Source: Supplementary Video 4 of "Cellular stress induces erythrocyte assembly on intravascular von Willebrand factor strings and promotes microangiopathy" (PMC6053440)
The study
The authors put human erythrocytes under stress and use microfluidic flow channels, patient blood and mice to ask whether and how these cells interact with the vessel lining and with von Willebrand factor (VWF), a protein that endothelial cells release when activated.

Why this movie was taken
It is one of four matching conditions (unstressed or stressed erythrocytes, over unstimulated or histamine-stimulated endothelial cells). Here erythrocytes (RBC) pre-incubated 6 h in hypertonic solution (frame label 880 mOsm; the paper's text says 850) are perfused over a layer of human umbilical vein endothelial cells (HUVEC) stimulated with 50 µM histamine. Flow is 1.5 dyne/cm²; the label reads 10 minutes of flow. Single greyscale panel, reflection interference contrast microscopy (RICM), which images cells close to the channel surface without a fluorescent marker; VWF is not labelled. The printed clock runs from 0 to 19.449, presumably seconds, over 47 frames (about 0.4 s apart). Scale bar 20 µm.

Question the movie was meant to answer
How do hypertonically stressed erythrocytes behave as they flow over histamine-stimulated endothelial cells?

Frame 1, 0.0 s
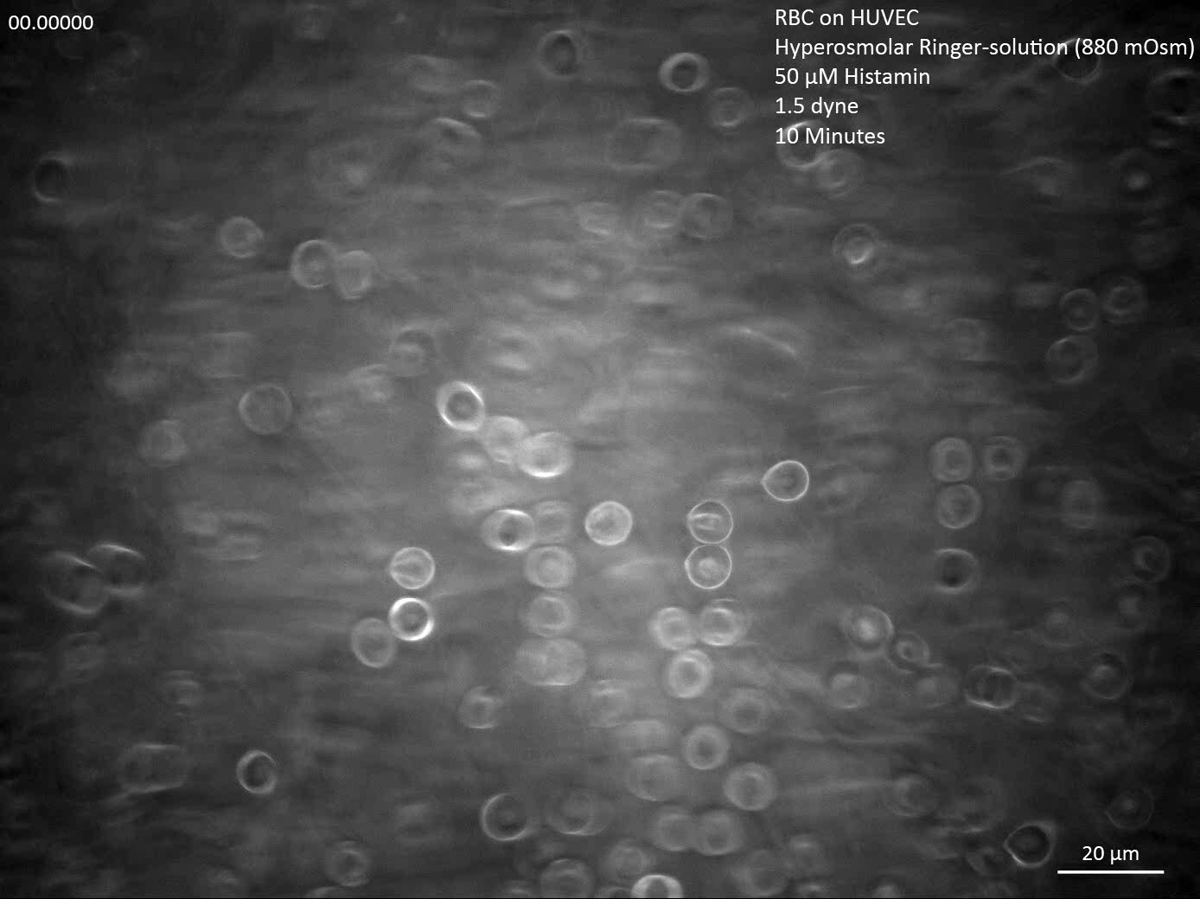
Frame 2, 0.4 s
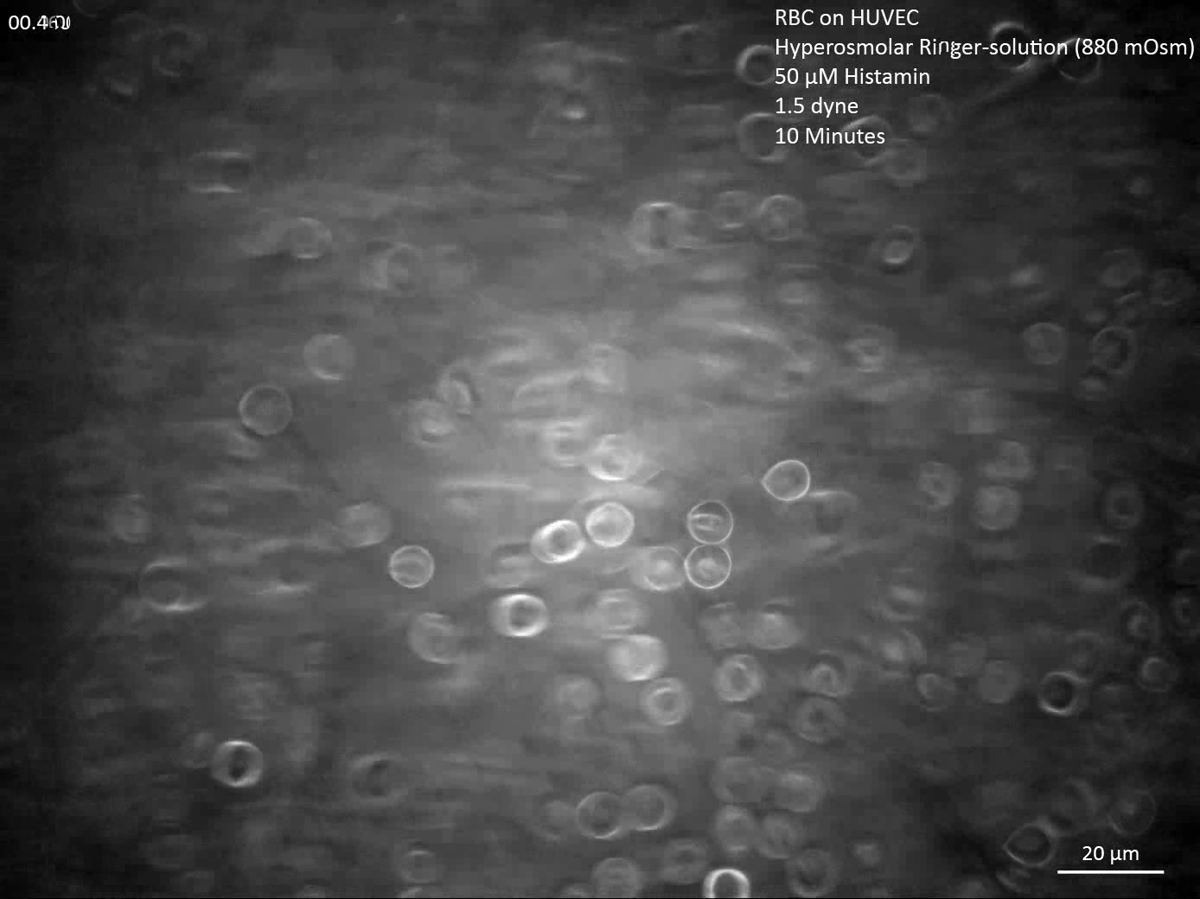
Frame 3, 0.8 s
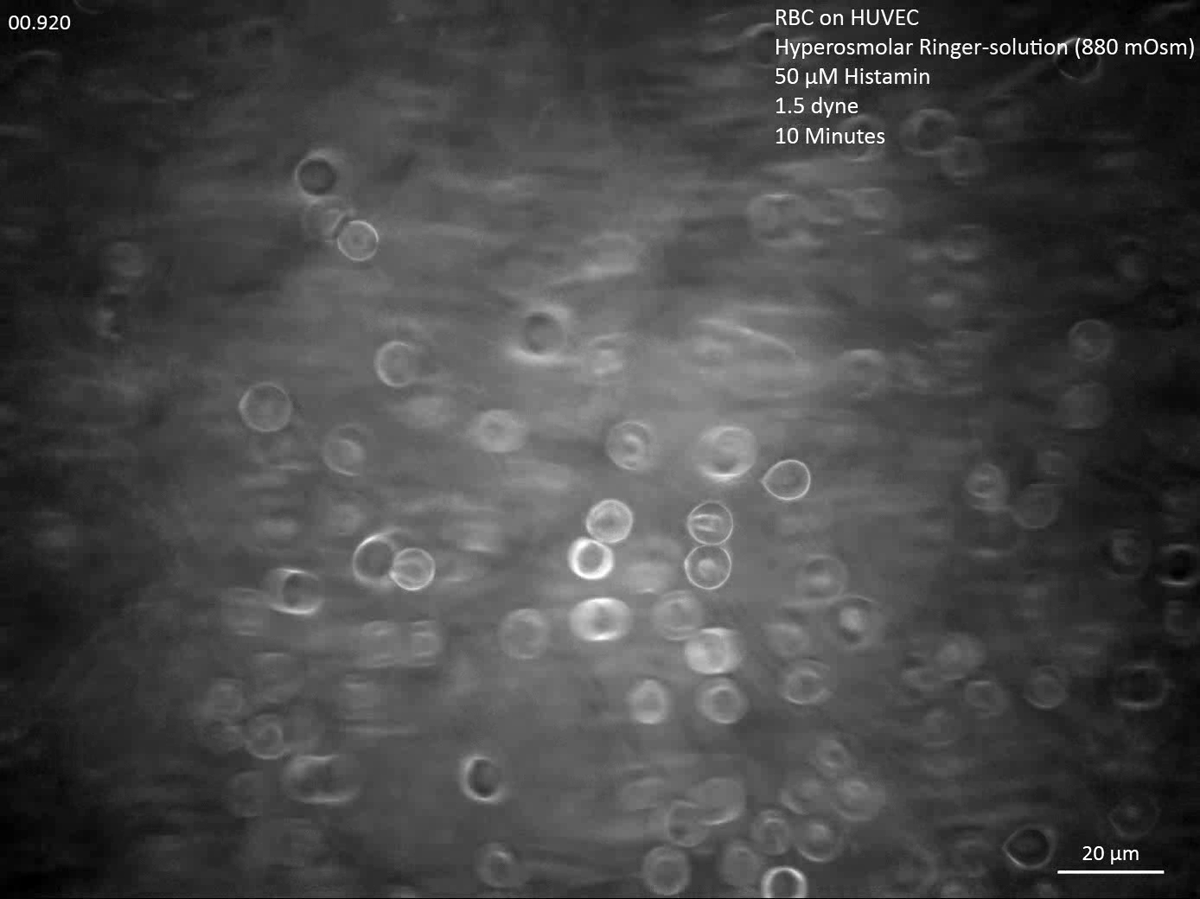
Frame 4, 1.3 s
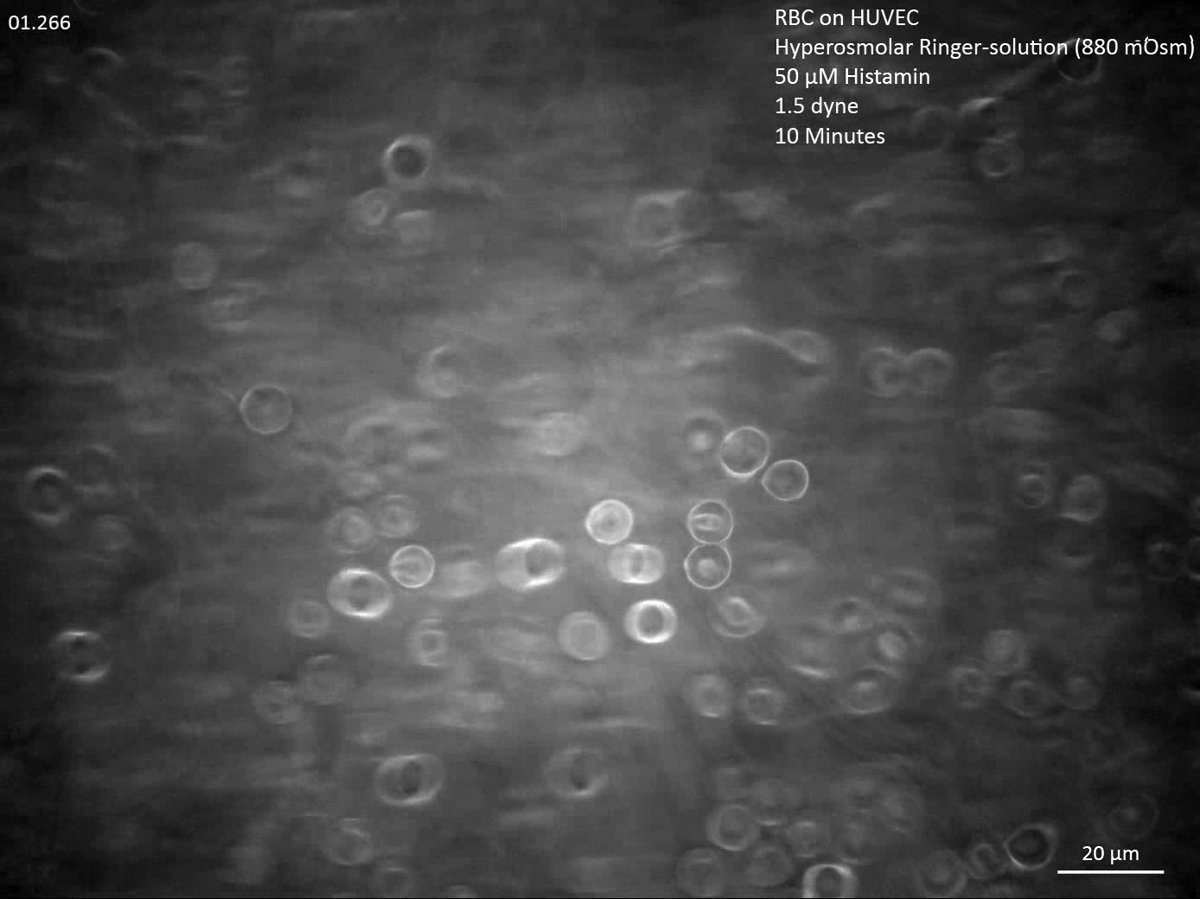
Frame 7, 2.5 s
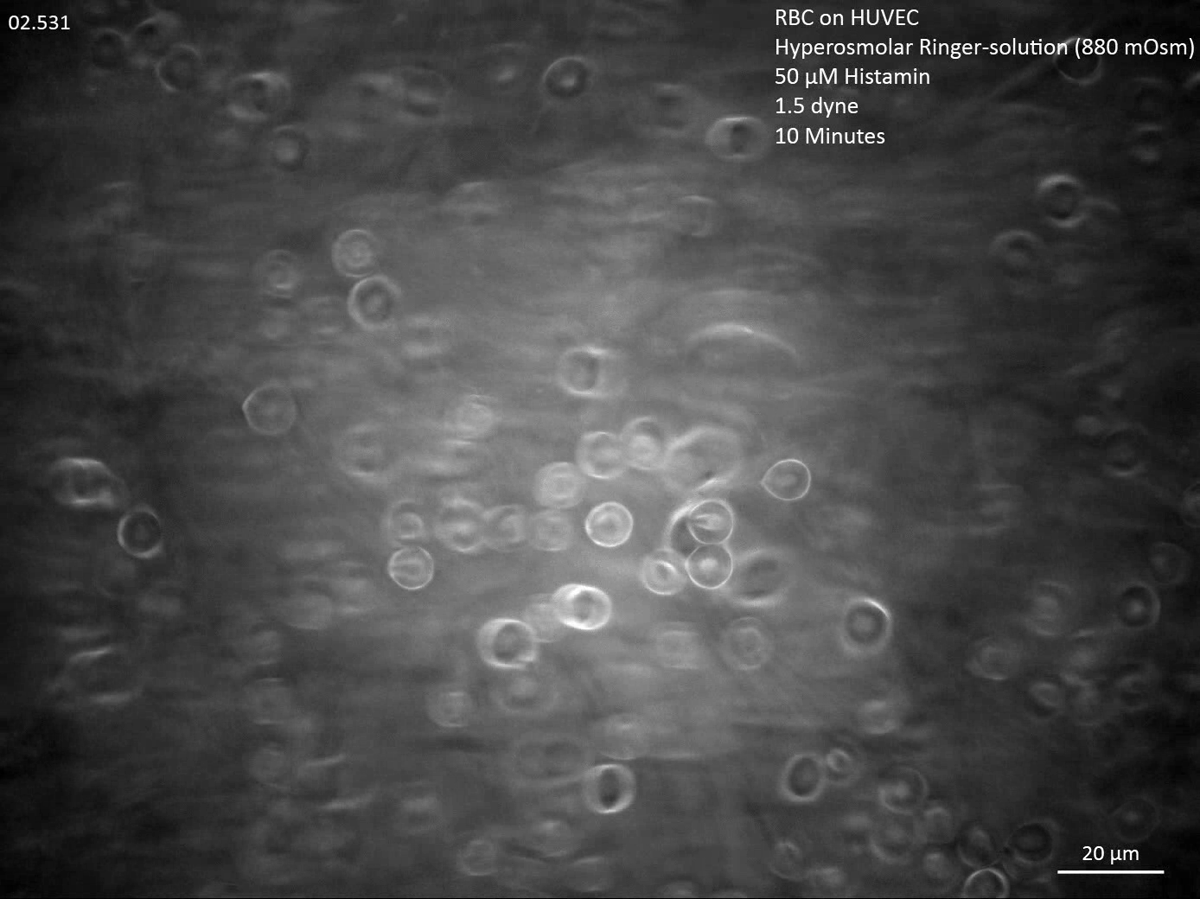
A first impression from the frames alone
Anchors yield in small slips, sometimes re-holding and sometimes failing. Seen: the tapered cell moves about 5 µm downstream over the movie, partly in discrete slips, and keeps its upstream taper. The bar-marked cell slips about 2.5 µm under collision and is free one frame later. The faint downstream cell slips about 1.5 µm and is gone one frame later, after more than 17 s. Inference: the anchor has internal give, as in an unfolding or lengthening VWF string, a growing membrane tether, or successive bond loss with re-bonding. The same type of slip ends differently in different cells, so slip size or remaining bond number might predict release.

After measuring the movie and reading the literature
Some held red cells jump downstream, then re-hold
A minority of stressed red blood cells stuck to activated vessel-lining cells under flow creep or jump a few micrometres downstream and hold again, and in a companion movie 27 of 46 detected departures had no measurable warning slip.

What cannot be tested comes first: neither VWF nor membrane is labelled, and no full-rate recording is available, so the mechanism behind these movements is inference.

Some stressed red cells caught on histamine-activated endothelium are not rigidly fixed. The upstream tapered cell stays still for two seconds, creeps for 2.9 µm, stops for about 5.5 s, jumps 1.3 µm between two frames and stops for at least 7.6 s. Net travel is about 4.3 µm relative to four other captives, and the background barely moves, so stage motion is excluded. Tip and body travel together, so the cell is not simply stretching. It is the only one of 11 tracked captives to do this, and most of its travel is smooth rather than stepped.

The other two examples need correcting. The bar-marked cell is still for 12 frames, then shifts about 2 µm just after another cell presses on it. Afterwards it seems to move only about 12, 8 and 1 µm per frame (by eye; identity inferred), so 'free' is doubtful. The faint downstream cell shifts in its first two seconds, sits for 15 s and disappears between frames 41 and 42 without a preceding slip.

Video 6 (60 s at 5 fps, opposite flow, tapers reversed) shows the same repertoire. Automatic calls gave 25 downstream steps in 17 of 97 held tracks; I confirmed 5 steps in 4 tracks by eye. One teardrop cell jumps 4.5 µm, holds 20 s, then vanishes without a slip; another jumps 6.9 µm and holds 38 s more. Of 46 release calls, 27 had 0.5 µm or less of prior movement, 3 were intermediate and 16 had more than 0.8 µm. So a slip is not a necessary prelude, but it does precede a sizeable minority. Duplicates, overlapping cells, 0.2 s sampling and the missing upstream-jump control limit these counts, and the panels pool different Annexin V treatments.

Give in a VWF string or its attachments is my preferred cause (about 50%); the paper's Fig. 1D shows cells hanging from strings. Membrane-tether growth is a strong rival, since red-cell tethers on glass are reported to lengthen above 1.5 dyn/cm2, this shear. Collisions may trigger some slips but were not scored systematically.

The source paper reports transient or firm adhesion and counts; supplementary Fig. S3 was not seen. The nearest opened paper shows erythrocytes on VWF strings with some detachment. What is left as new is the micrometre creep, jump and re-hold, and slip-less release: a new case of a known kind.

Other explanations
Red-cell membrane tether growth (about 30%, alone or with string give). For: smooth accelerating creep, teardrop shape; review PMC8228733 cites Hochmuth's tethers on glass lengthening steadily above 1.5 dyn/cm2, this shear. Against: abrupt jumps between flat plateaus; no tether resolved, though RICM may miss one.
Collision pushing the cell to a new binding site (about 15% as sole cause; possible trigger). For: contact just before the bar-marked slip and during the tapered cell's creep; in Video 6 a new captive settled beside the 4.5 µm jumper about 1 s before its jump. Against: contact at frame 3 moved the bar-marked cell by no more than about 1 px. Collisions were not scored against slips systematically.
Stage drift, focus or display artefact (under 3%): fixed neighbours and background.
Tracking error: likely in part of the 25 step calls and 46 release calls, not in those checked by eye.

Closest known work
Nearest, PMC5332109 (opened in passages): calcium-loaded erythrocytes on VWF strings of histamine-activated HUVEC, 0.72 dyn/cm2, with some detaching and firm versus loose adhesion quantified. What is left: micrometre creep or jump with re-holding, and releases without prior slip, not found in the passages read (its videos and S4 Fig not viewed).
PMC8228733 (opened in passages): red-cell tethers under shear, same teardrop shape and creep; glass or other ligands, no plateau jumps in passages read.
PMC5491521 (abstract listing only): bacterial tethers detach and successively re-attach; same principle, different cell.
Stop-and-go platelet motion on VWF is established knowledge; search returned no direct paper. Deng 2019 on sickle-cell detachment was seen only as a citation.

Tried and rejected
Stage drift. First Video 6 detector discarded as noise-dominated (596 mostly noise tracks); second filtered and deduplicated in a check, still imperfect: tracks 61/69 and 70/87 overlap, track 34 may swap cells, and steps were sought only downstream, so there is no upstream-jump false-positive rate. A check did list large apparent upstream jumps in some noisy tracks, which I took as tracking errors and mostly did not inspect. Dark object at the right margin (about 1190,310) as the faint cell: rejected, still held at frame 47. Fixed step size: calls spread over 0.8-8 µm, no obvious quantum, no formal test. 'Free one frame later' for the bar-marked cell: doubtful, identity not tracked.

